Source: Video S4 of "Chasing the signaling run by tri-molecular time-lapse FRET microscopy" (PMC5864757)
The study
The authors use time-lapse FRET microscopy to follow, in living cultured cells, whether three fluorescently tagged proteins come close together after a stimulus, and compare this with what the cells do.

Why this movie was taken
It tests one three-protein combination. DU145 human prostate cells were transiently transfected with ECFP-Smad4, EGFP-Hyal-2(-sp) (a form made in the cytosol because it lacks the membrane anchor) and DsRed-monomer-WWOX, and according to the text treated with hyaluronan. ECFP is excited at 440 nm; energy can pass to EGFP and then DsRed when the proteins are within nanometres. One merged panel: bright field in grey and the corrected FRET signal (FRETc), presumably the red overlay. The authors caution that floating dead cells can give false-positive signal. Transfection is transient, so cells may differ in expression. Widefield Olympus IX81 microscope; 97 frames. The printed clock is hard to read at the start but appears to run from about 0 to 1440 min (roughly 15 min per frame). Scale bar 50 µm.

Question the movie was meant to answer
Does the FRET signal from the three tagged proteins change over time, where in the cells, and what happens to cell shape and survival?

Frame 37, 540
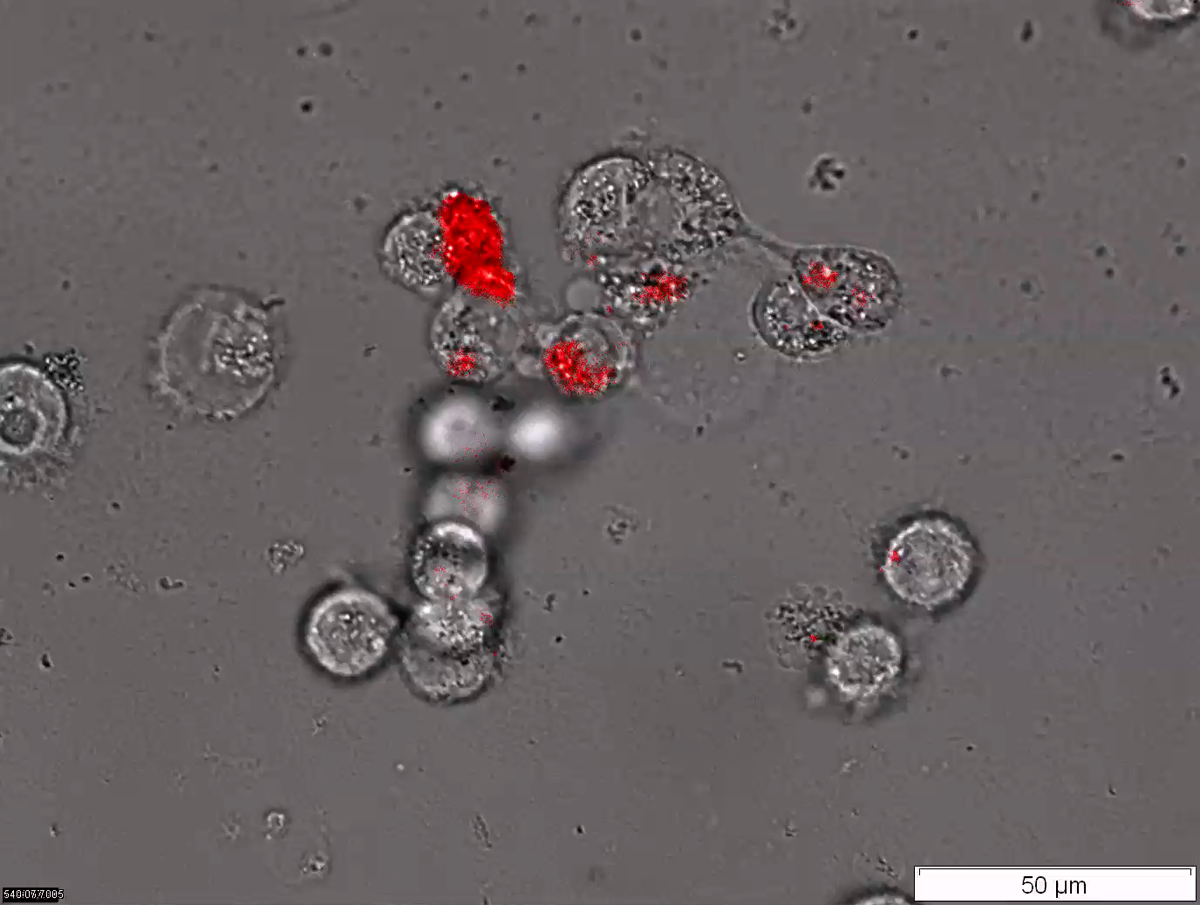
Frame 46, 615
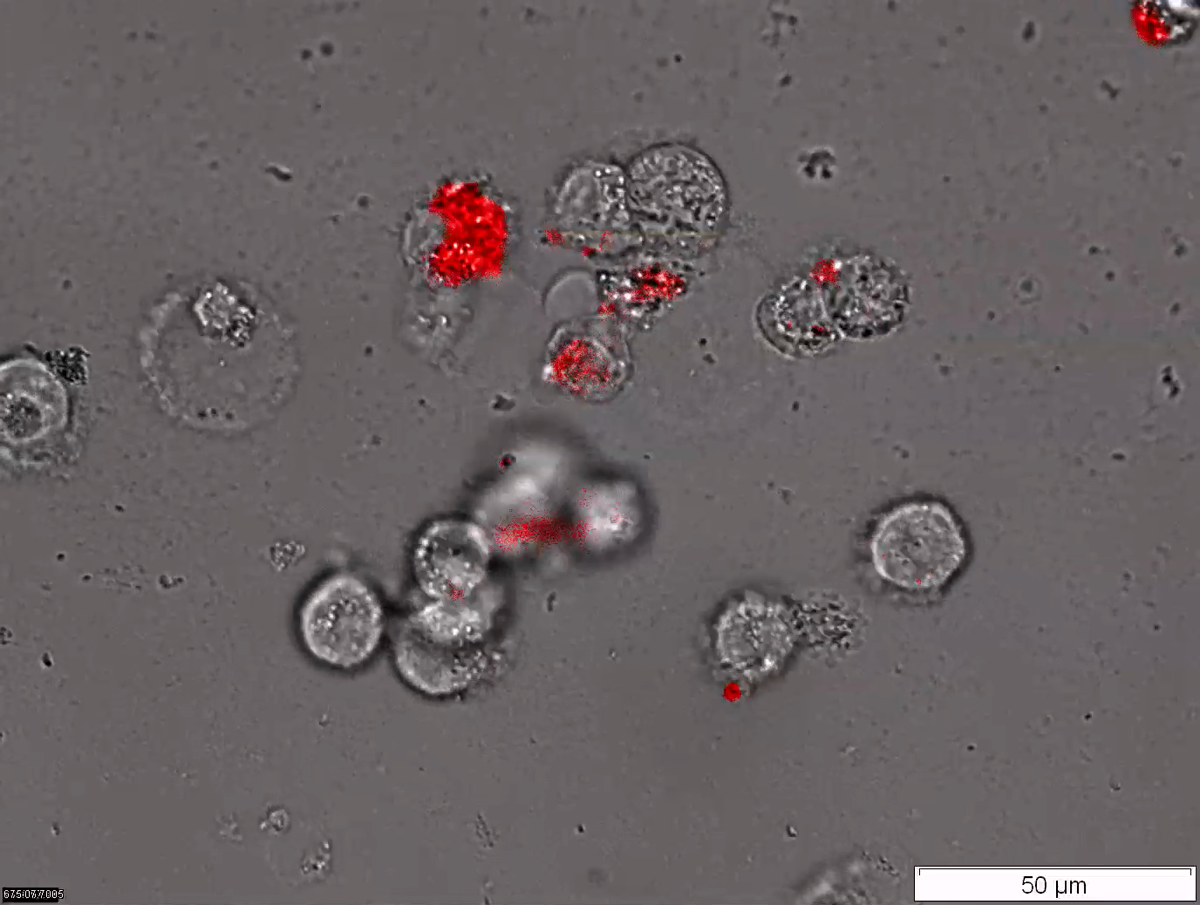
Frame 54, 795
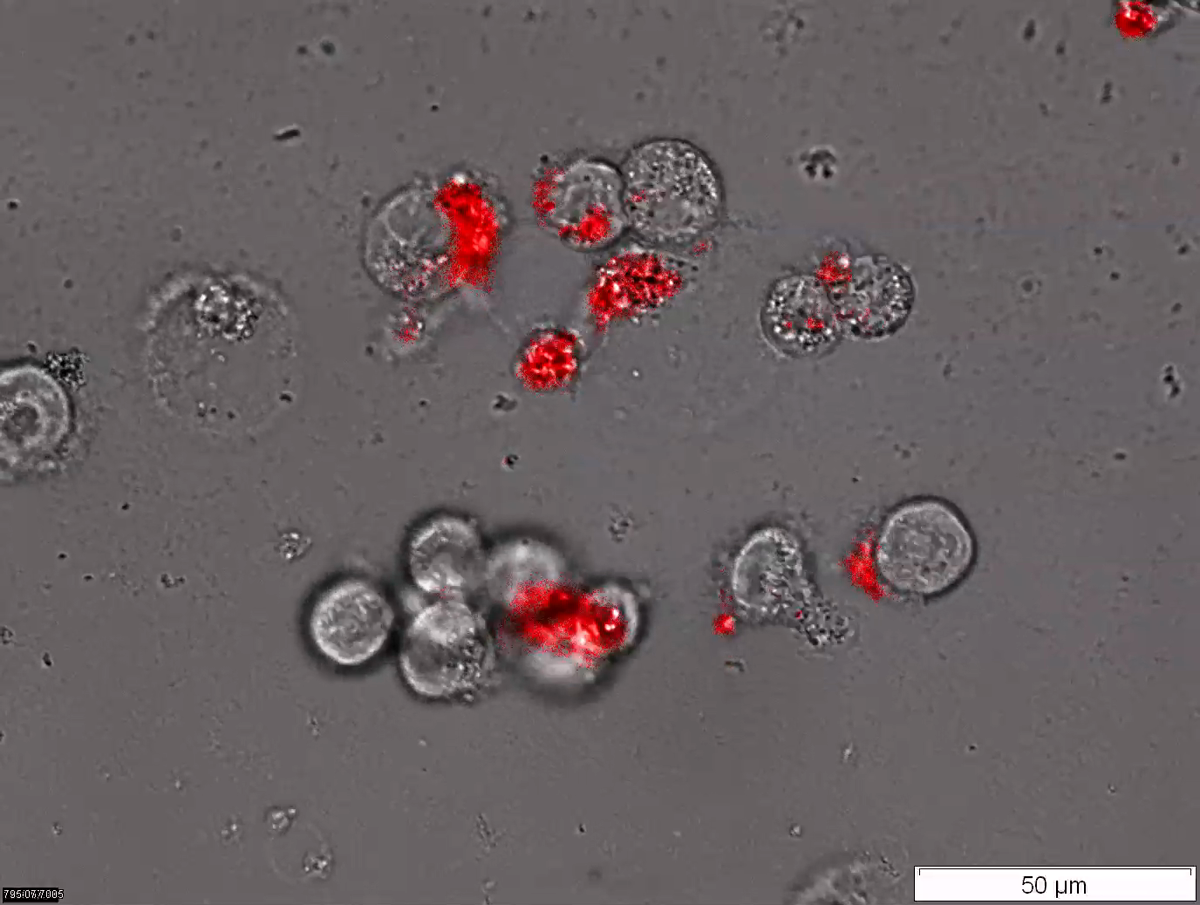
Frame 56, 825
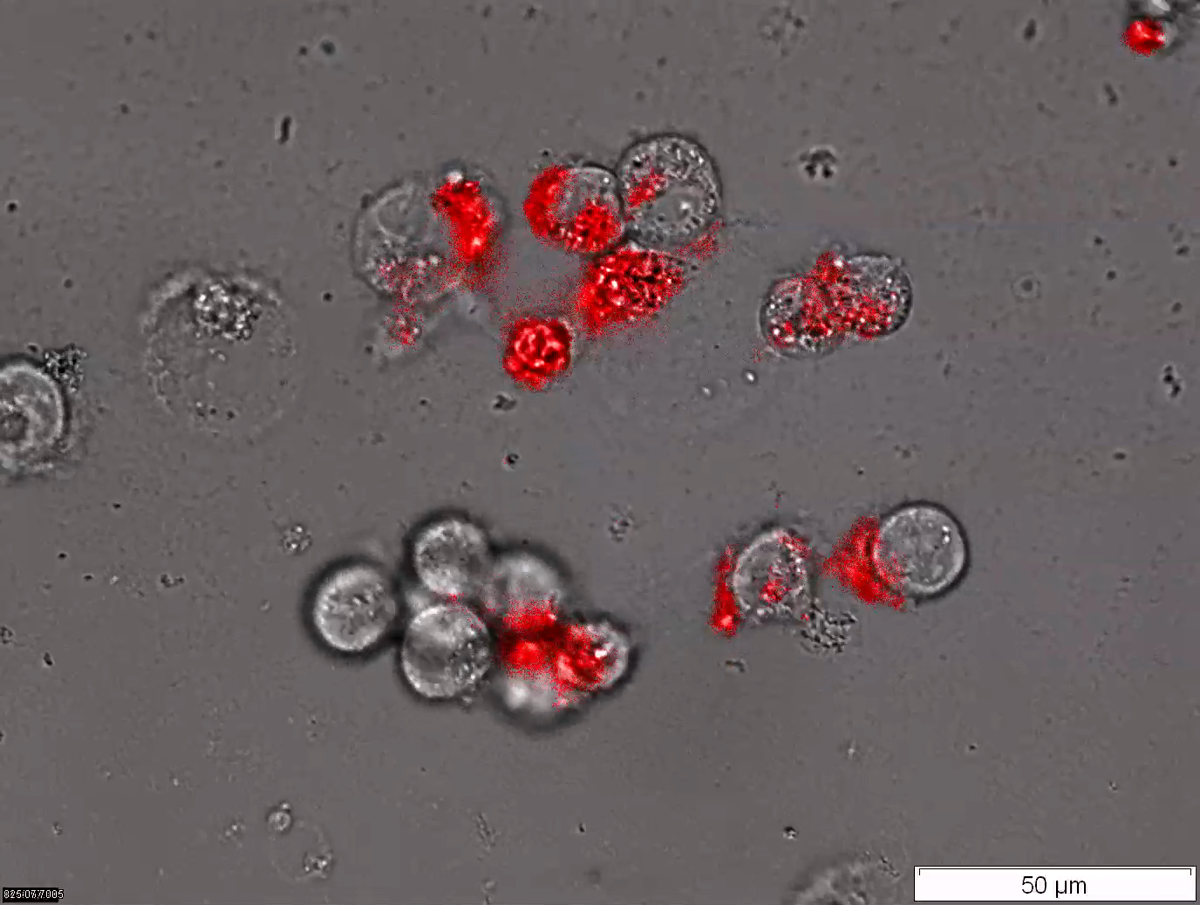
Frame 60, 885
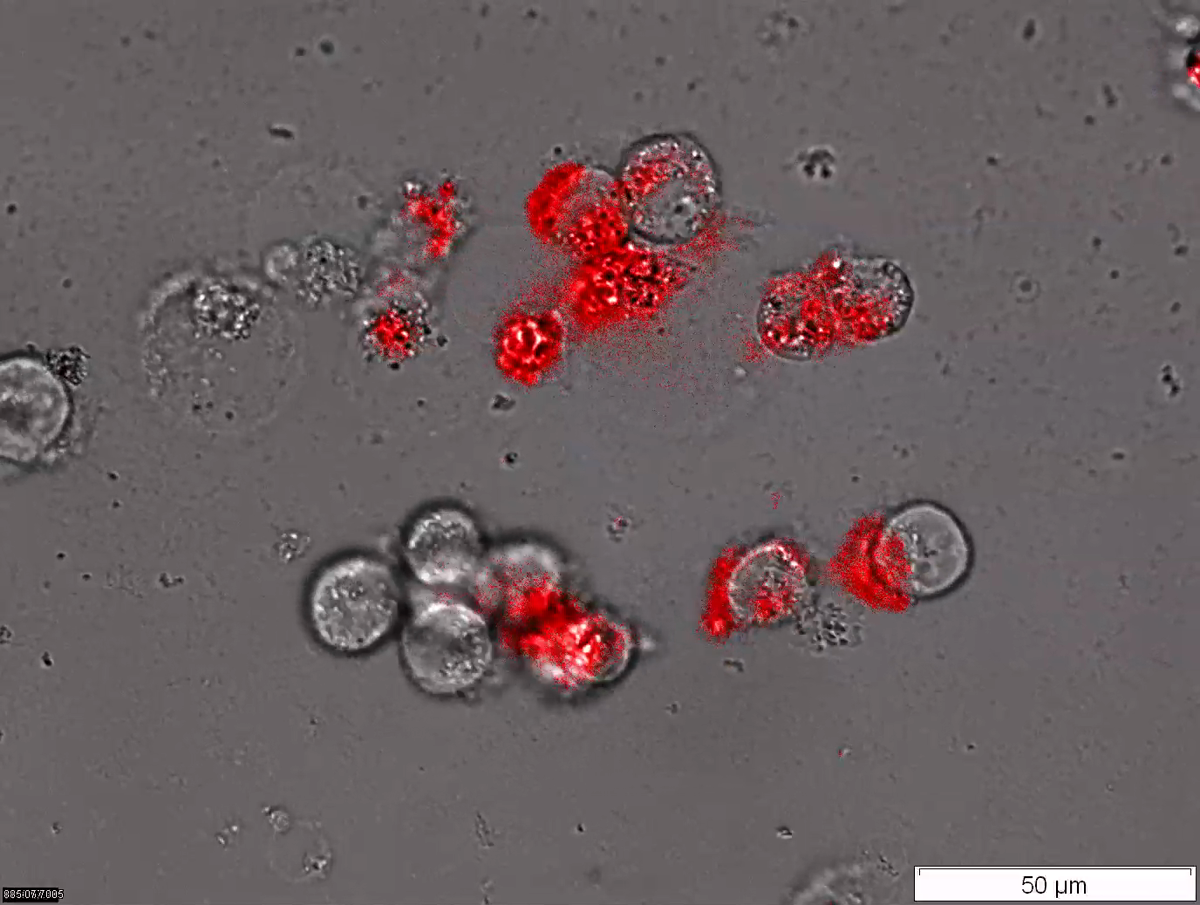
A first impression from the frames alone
FRETc does not enter the large bubbles and persists in the collapsed body for hours. Seen: the balloons at frames 32-37 and 68-78 are essentially FRETc-free, while the granular remnant stays positive; the middle cell's remnant is still positive at frame 97. Established: freely soluble proteins would tend to mix into a continuous cytoplasmic bubble or escape after rupture. Inference: Smad4, cytosolic Hyal-2 and WWOX may be held in aggregates or on cytoskeleton or organelles, making the signal a marker of insoluble material rather than signalling. Dilution below threshold and autofluorescence or bleed-through from dying cytoplasm are real alternatives.

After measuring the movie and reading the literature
FRET signal stays behind in some ballooning cells
In two of three signal-carrying cells that ballooned, the three-protein FRET signal at first stayed in the shrunken body rather than filling the bubble, but one bubble later gained a faint haze, the third cell stayed red as it swelled, and two other cells ballooned and left red-free remains, so the movie cannot say why the signal stays.

The tests that would decide the cause (raw channels, photobleaching, an inert reporter, extraction, untransfected dying cells) cannot be run on this rendered movie. What follows is about where the red signal is seen.

Some cells die by blowing out a large pale balloon beside a granular body. I examined five. Three carried or adjoined red signal, and their balloons were at background at first in two. The middle cell is the cleanest: its balloon matches empty field until frame 56, while the adjoining body is bright. In the lower-right pair the balloon stays at background and the red wedge neither spreads nor fades when it forms. The middle body is still red about 16 hours later, at frame 97.

The contrary results are as strong. A haze appears over the middle balloon from frame 57, mostly near the body. The third cell stays largely red at its rim as it swells, although its top clears for some frames. The right-hand body was red-free before ballooning, so nothing visible was kept out of it.

The remaining two cells are useful in another way. A far-left cell swelled, spread suddenly at frames 44-45 and never had a red pixel in 97 frames; a grey cell that burst at 57-58 left an essentially red-free remnant. Dying cytoplasm is therefore not always red, which weakens simple autofluorescence. It also shows ballooning without visible FRETc in one cell throughout. Whether these cells lacked plasmids is unknown.

Timing still calls for caution. The middle remnant brightens about five-fold between frames 46 and 60, hours after ballooning, in step with several cells, and dips with them at 72-73. Shared focus, lamp or processing changes could do this.

Four sampled S5 blebs are red-free, whereas EYFP-TIAF1 in S6 enters three of three blebs. These are different proteins and readouts, so the contrast is only suggestive.

I favour dense cytoplasm giving visible FRETc and watery balloons giving too little. Simple dilution does not quite suffice, so retention on aggregates or organelles remains possible but untested.

The source paper does not discuss bubble content, though Fig. 2f shows this scene with the haze; Fig. 3e replots the time course, and Fig. S2 vector controls are low. The nearest opened work, PMC4480731, saw soluble reporters enter bubbles and a Golgi marker stay. This is a modest new case of that kind.

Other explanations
(a) Proteins bound to aggregates, organelles or cytoskeleton (first reader), about 25%. For: about 16 h persistence in one remnant and no wedge loss; soluble EYFP-TIAF1 enters blebs in S6. Against: 1 of 3 red cells stays red while swelling; late haze; right-hand body never red; S6 is another protein, cell line and readout.
(b) Signal not tri-molecular FRET (autofluorescence, bleed-through, processing), about 15%, lowered by the new check. For: remnant brightens after ballooning in step with most cells; S5 cells flicker together (0.88); authors warn of false positives from floating dead cells. Against: 2 of 5 ballooned cells leave essentially red-free granular remnants, so dying cytoplasm does not by itself always give red; vector controls are low, about 1000 versus about 11000 in Fig. 1e. Neither excludes bleed-through in tag-expressing dying cells.
(c) About 5%: other optics, e.g. focus or overlap alone. Right-hand balloon arising from an already red-free body or neighbour is likely for that one cell and compatible with the main explanation.
(d) Haze over the middle balloon as out-of-focus light or spread lamella: open. Against glare alone: the isolated wedge has a sharp edge. For: haze also occurs outside the balloon.

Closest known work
Nearest: PMC4480731 (opened, passages). COS7 bubbling death after UV/cold shock: EGFP, ECFP, EGFP-WW domain of WWOX and EGFP-LC3 enter the bubble, Golgi ECFP is largely retained, cytosolic aggregation mentioned as data not shown. Also states that neighbours without EGFP bubble too. Left as new: an unremarked FRETc-negative balloon phase for Smad4/Hyal-2(-sp)/WWOX in DU145 cells, and ballooning in two cells with red-free remnants.
PMC5386674 (opened, passages): original report; bubbling at 5-16 h; nothing found on bubble content.
PMC10611922 (opened, passages): pyroptotic corpses lose soluble proteins and keep organelles; different death, no FRET.
PMC5138198 (listing only); PMC4981022 and PMC6637503 (listing only): not opened.

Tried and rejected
General exclusion from large bubbles: rejected (2 of 3 at first, 1 of 3 throughout). All dying cytoplasm gives false red: rejected (2 of 5 remnants red-free). Glare as sole haze source: not supported, not excluded. Ballooning-specific loss from the middle remnant (188k to 102k, f30-40): not specific; the right pair fell more, the low cell rose. Persistence as proof of a stable complex: rejected (synchronised brightening). Literature searches gave no closer FRET case.

